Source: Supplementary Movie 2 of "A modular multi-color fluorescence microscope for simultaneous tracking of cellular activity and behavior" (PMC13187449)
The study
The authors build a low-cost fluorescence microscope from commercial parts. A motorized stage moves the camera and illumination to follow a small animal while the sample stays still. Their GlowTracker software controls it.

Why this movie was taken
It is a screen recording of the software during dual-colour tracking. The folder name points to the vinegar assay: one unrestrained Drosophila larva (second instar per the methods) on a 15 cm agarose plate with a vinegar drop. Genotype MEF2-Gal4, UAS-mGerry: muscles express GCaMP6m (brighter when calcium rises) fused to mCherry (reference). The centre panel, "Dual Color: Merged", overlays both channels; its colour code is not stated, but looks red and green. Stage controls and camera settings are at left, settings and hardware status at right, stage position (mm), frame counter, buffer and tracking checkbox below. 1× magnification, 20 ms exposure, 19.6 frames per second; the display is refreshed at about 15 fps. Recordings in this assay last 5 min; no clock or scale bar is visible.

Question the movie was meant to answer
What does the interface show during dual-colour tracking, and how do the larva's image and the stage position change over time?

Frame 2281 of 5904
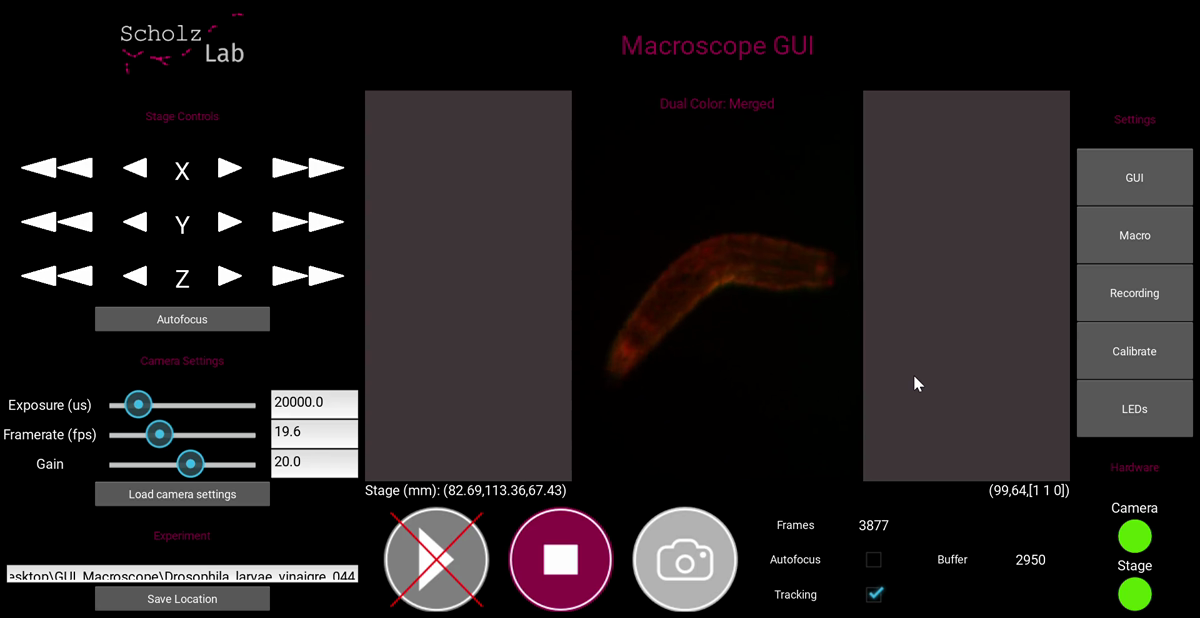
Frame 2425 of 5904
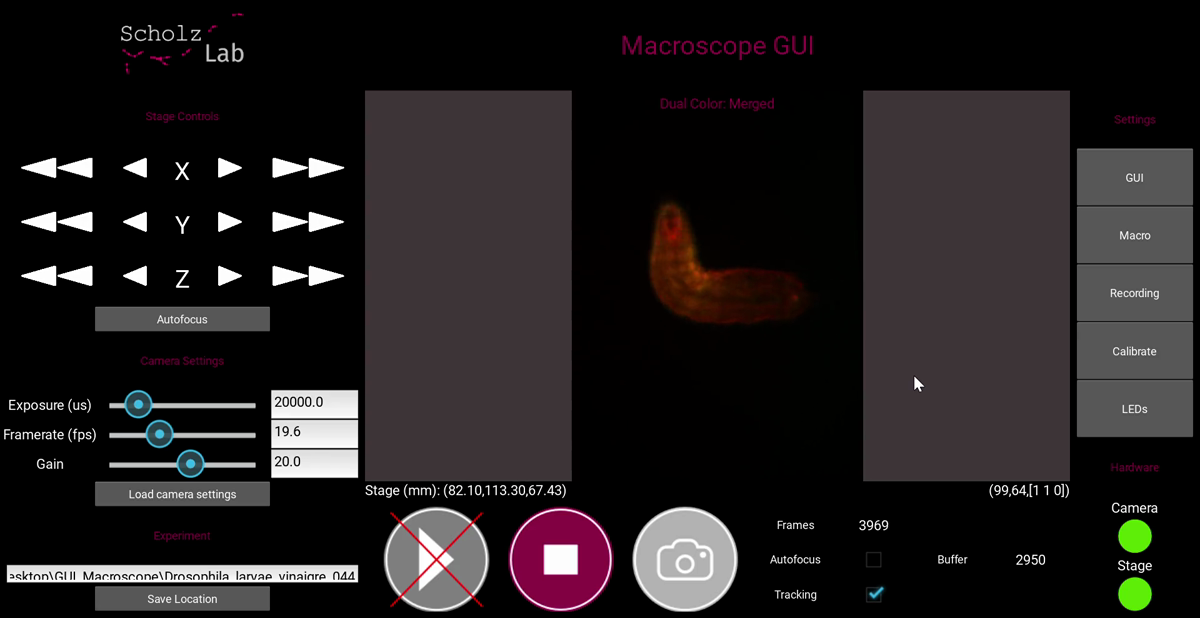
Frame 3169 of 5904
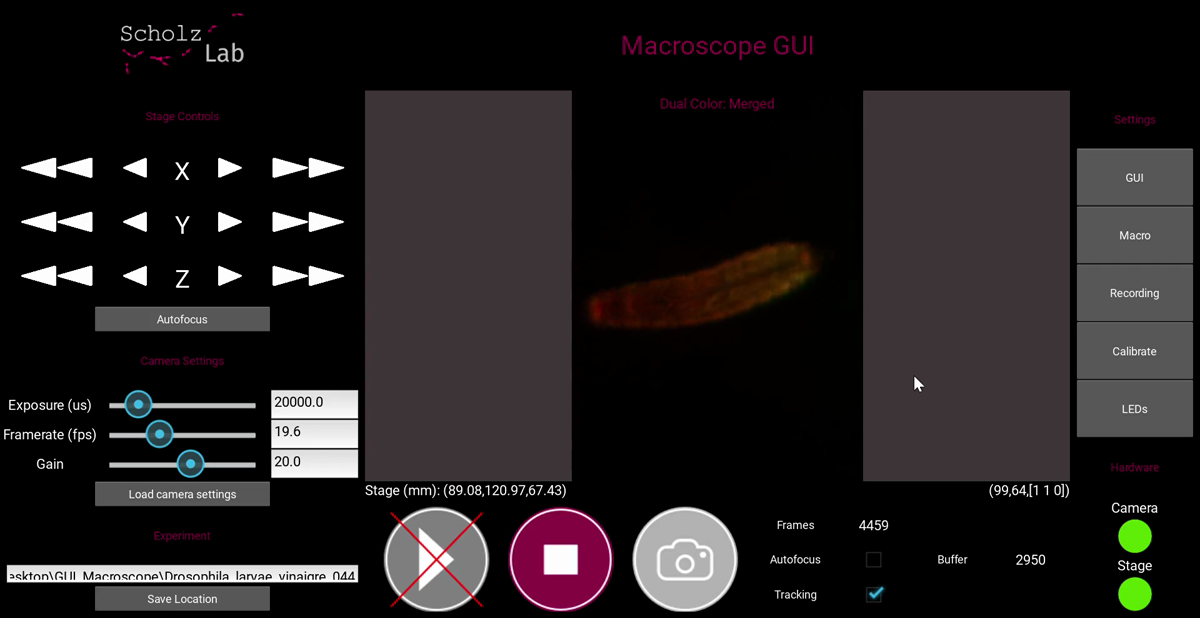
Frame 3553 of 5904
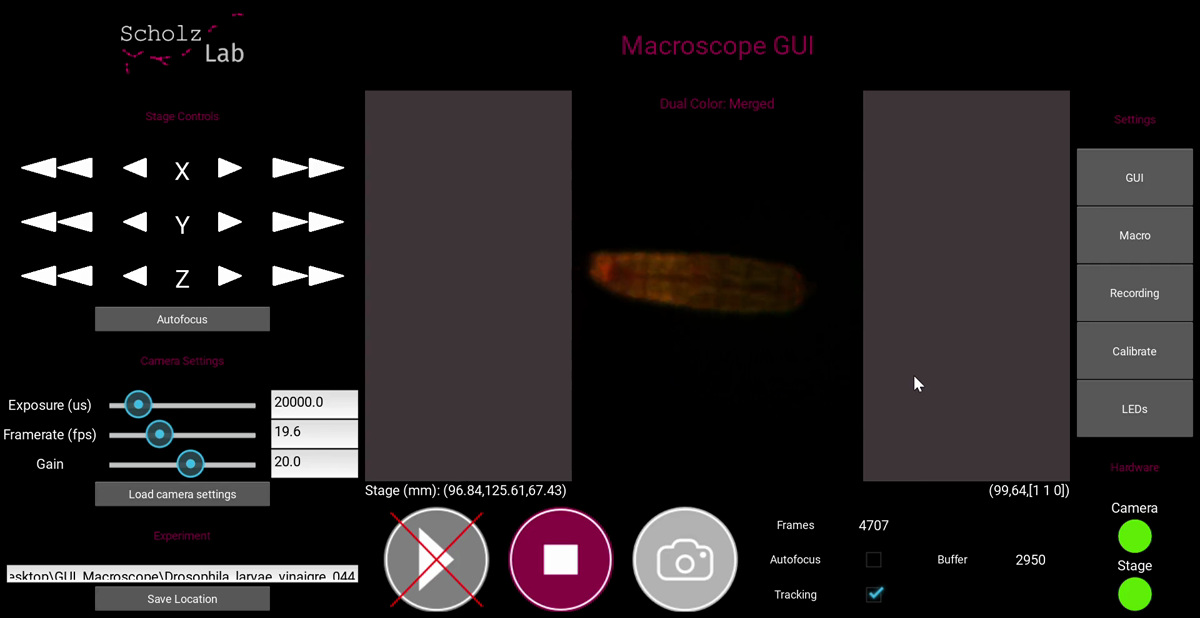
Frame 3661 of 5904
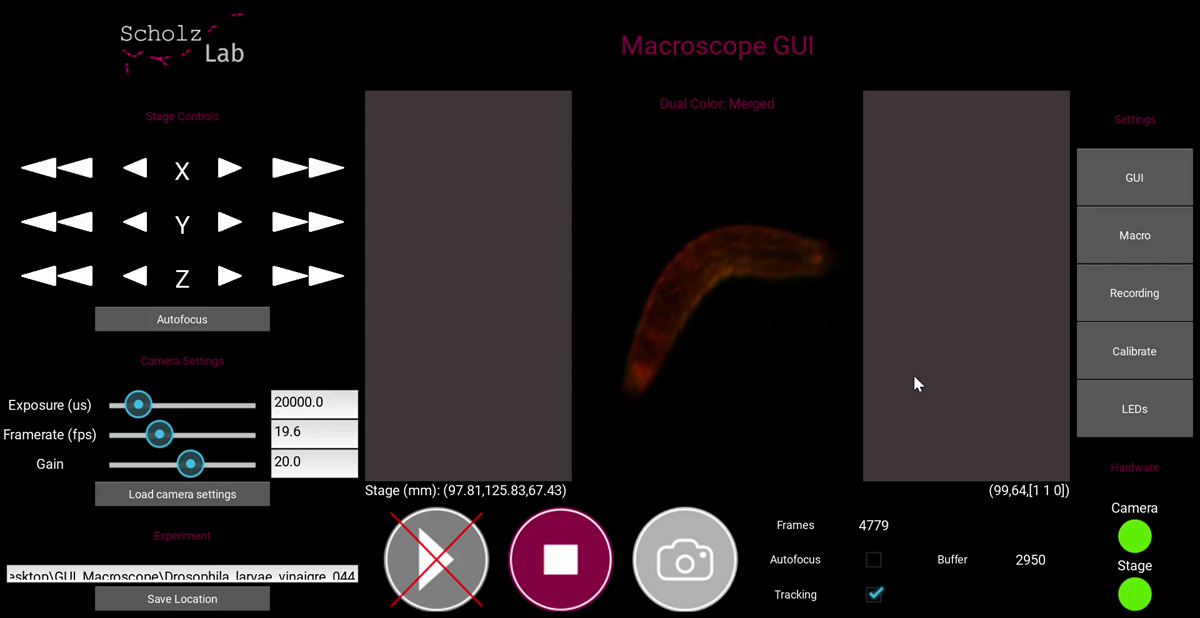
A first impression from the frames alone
Casts that switch sides pass through a short, straight, bilaterally GCaMP-rich anterior. Seen (notes 4, 5, 9, 11, 14): between opposite bends the head end withdraws, becomes short and blunt, and shows raised GCaMP/mCherry on both sides. It then hooks the other way and the signal concentrates on the new inner flank, within about 0.3-0.7 s in several cases. The one cast that deepened on the same side (4285 to 4297) showed no such stage. Inference: co-contraction of both sides may reset posture, or both sides' motor drive may overlap during the switch, instead of left simply turning off as right turns on. Compression could raise both channels, but the shift toward GCaMP is less easily explained that way.

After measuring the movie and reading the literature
Larva shortens most when its head switches sides
In one fly larva, all five head sweeps that reversed side passed through a strongly shortened body, more than most same-side sweeps, but the two-sided rise in calcium colour was no larger than in same-side sweeps or ordinary crawling and is distorted by a clipped green display.

A fly larva searching for odour stops and sweeps its head. The first reader saw that between opposite sweeps the head pulls back into a short, straight stub, rich in green calcium signal on both sides, and thought this special to switching.

The calcium part fails its main test. In a rule-based scan, the rise in green/red on the weaker flank was no greater in five side reversals (median 1.43-fold) than in four same-side casts (1.64) or eight first casts (1.45), and straight crawling reaches 2.05-fold at its 95th percentile. A same-side cast at 2331-2371 shows the bright two-sided stage clearly; another, at 4431, is short and bright on both sides without a ratio rise. Two first casts were mainly one-sided.

The display also misleads. Green beside the larva is clipped to exactly zero. Restoring ten counts removes the ratio rise in two of four measured switches, though the largest, at 2401, keeps some. The apparent gain of whole-body green at constant red is about what such an offset would give, so it does not prove calcium.

The shortening does survive. All five reversals shortened to 0.63-0.76 of the preceding length, against 0.70-0.85 in four same-side casts (p=0.03) and a median 0.86 in first casts. I excluded a fifth same-side cast because the midline failed; its measured 0.51 would go the other way. Events are few, clustered in bouts of one animal, and the rule was set after seeing the movie, so this is a lead.

Supplementary Movie 3 is unclipped and probably shows the same animal. In its one side switch examined, the front end brightens on both sides, then within about 0.2 s the outer flank drops and the inner stays high. The bilateral level is about an ordinary stride peak, shortening is small, and a cast from near straight looks the same.

The best account is that, in this larva, casts combine a symmetric retraction with an asymmetric turn, and that one side then outlasts the other. The muscle activity behind it is inferred; why reversals shorten more is untested, and the tracer or the larger bend change may contribute.

The source paper plots calcium only in straight navigation; Fig. 2 and Supplementary Figs. 3-4 show no left-right analysis of casts. Vaadia and colleagues already separate symmetric head retraction from asymmetric turning, and Berni describes symmetric thoracic contraction in rearing. Only the deeper retraction at reversals is possibly new.

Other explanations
1. Bilateral calcium-rich stage specific to switching, resetting posture (first reader). For: 5 of 5 reversals shorten strongly. Against: weaker-flank rise does not exceed same-side or first casts; same-side 2361 shows it clearly. About 10% for the calcium part. The narrower claim, deeper shortening at reversals, is seen here but rests on 5 against 4 events.
2. Clipped green plus compression makes the ratio rise. For; green follows red with log slope 2.04 in crawling and four measured switch frames lie below that curve. Against: Movie 3 is unclipped and still shows a rise. Likely a large contributor (60%); about 15% as the whole colour effect.
3. A peristaltic wave reaching the head, coinciding with the cast. For: crawling range of fold rise; Movie 3 rise sits on the stride oscillation. Against: deepest lengths are below crawling. Contributory.
4. GCaMP6m decay on the old side. Against: both flanks rise. About 5%.
5. Geometry: a bigger bend change, and a midline tracer that truncates tails, exaggerate shortening. Area also falls at 2401, 4251 and 4351, so not all. About 15% for the opposite/same difference.
6. Position-dependent colour: G/R rises 0.27 to 0.67 along the body and roughly along x, confounded.

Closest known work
PMC6624193 (Vaadia 2019, opened), nearest: exploring larvae turn left or right while retracting the head; retraction symmetric, turning asymmetric, separable as sum and difference of left-right proprioceptor calcium. Differs: proprioceptors rather than muscle, confined arena, no opposite- against same-side comparison in the passages read.
PMC4446794 (Berni 2015, opened): turns use unilateral anterior contraction; rearing is a similar sequence with bilaterally symmetric thoracic contraction; turns need midline crossing. Differs: no repeated-cast comparison in passages read.
PMC3156121 (Lahiri 2011, opened): asymmetric anterior contraction in head sweeps from muscle GFP; no retraction between casts in passages read.
PMC6636753 (axial and transverse mechanics) and PMC5507455 (multiple casts): abstracts only.
What is left as new: only the deeper shortening at reversals than at same-side casts, and the muscle-reporter view of it, in one larva.

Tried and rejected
Could not be run: calcium-insensitive control, GCaMP6m deconvolution at 0.33 s sampling, silencing of commissural neurons, more animals, raw recordings. First midline had hooked tails and was replaced; the second still truncates tails and fails in tightly curled frames (4441-4541) and is poor at 4291, so 4291-4301 is a weak same-side event. Anterior bins are fractions of length, so material shifts between bins. The red-conservation argument for calcium was dropped after clipping was found. Whole-panel red rises about 6% at 2401 (577k->613k) and whole-panel green is contaminated by background. Orientation matching of Movie 3 failed (0.48 rad). No repeats among kept frames 2201-4600. Searches gave no direct match.

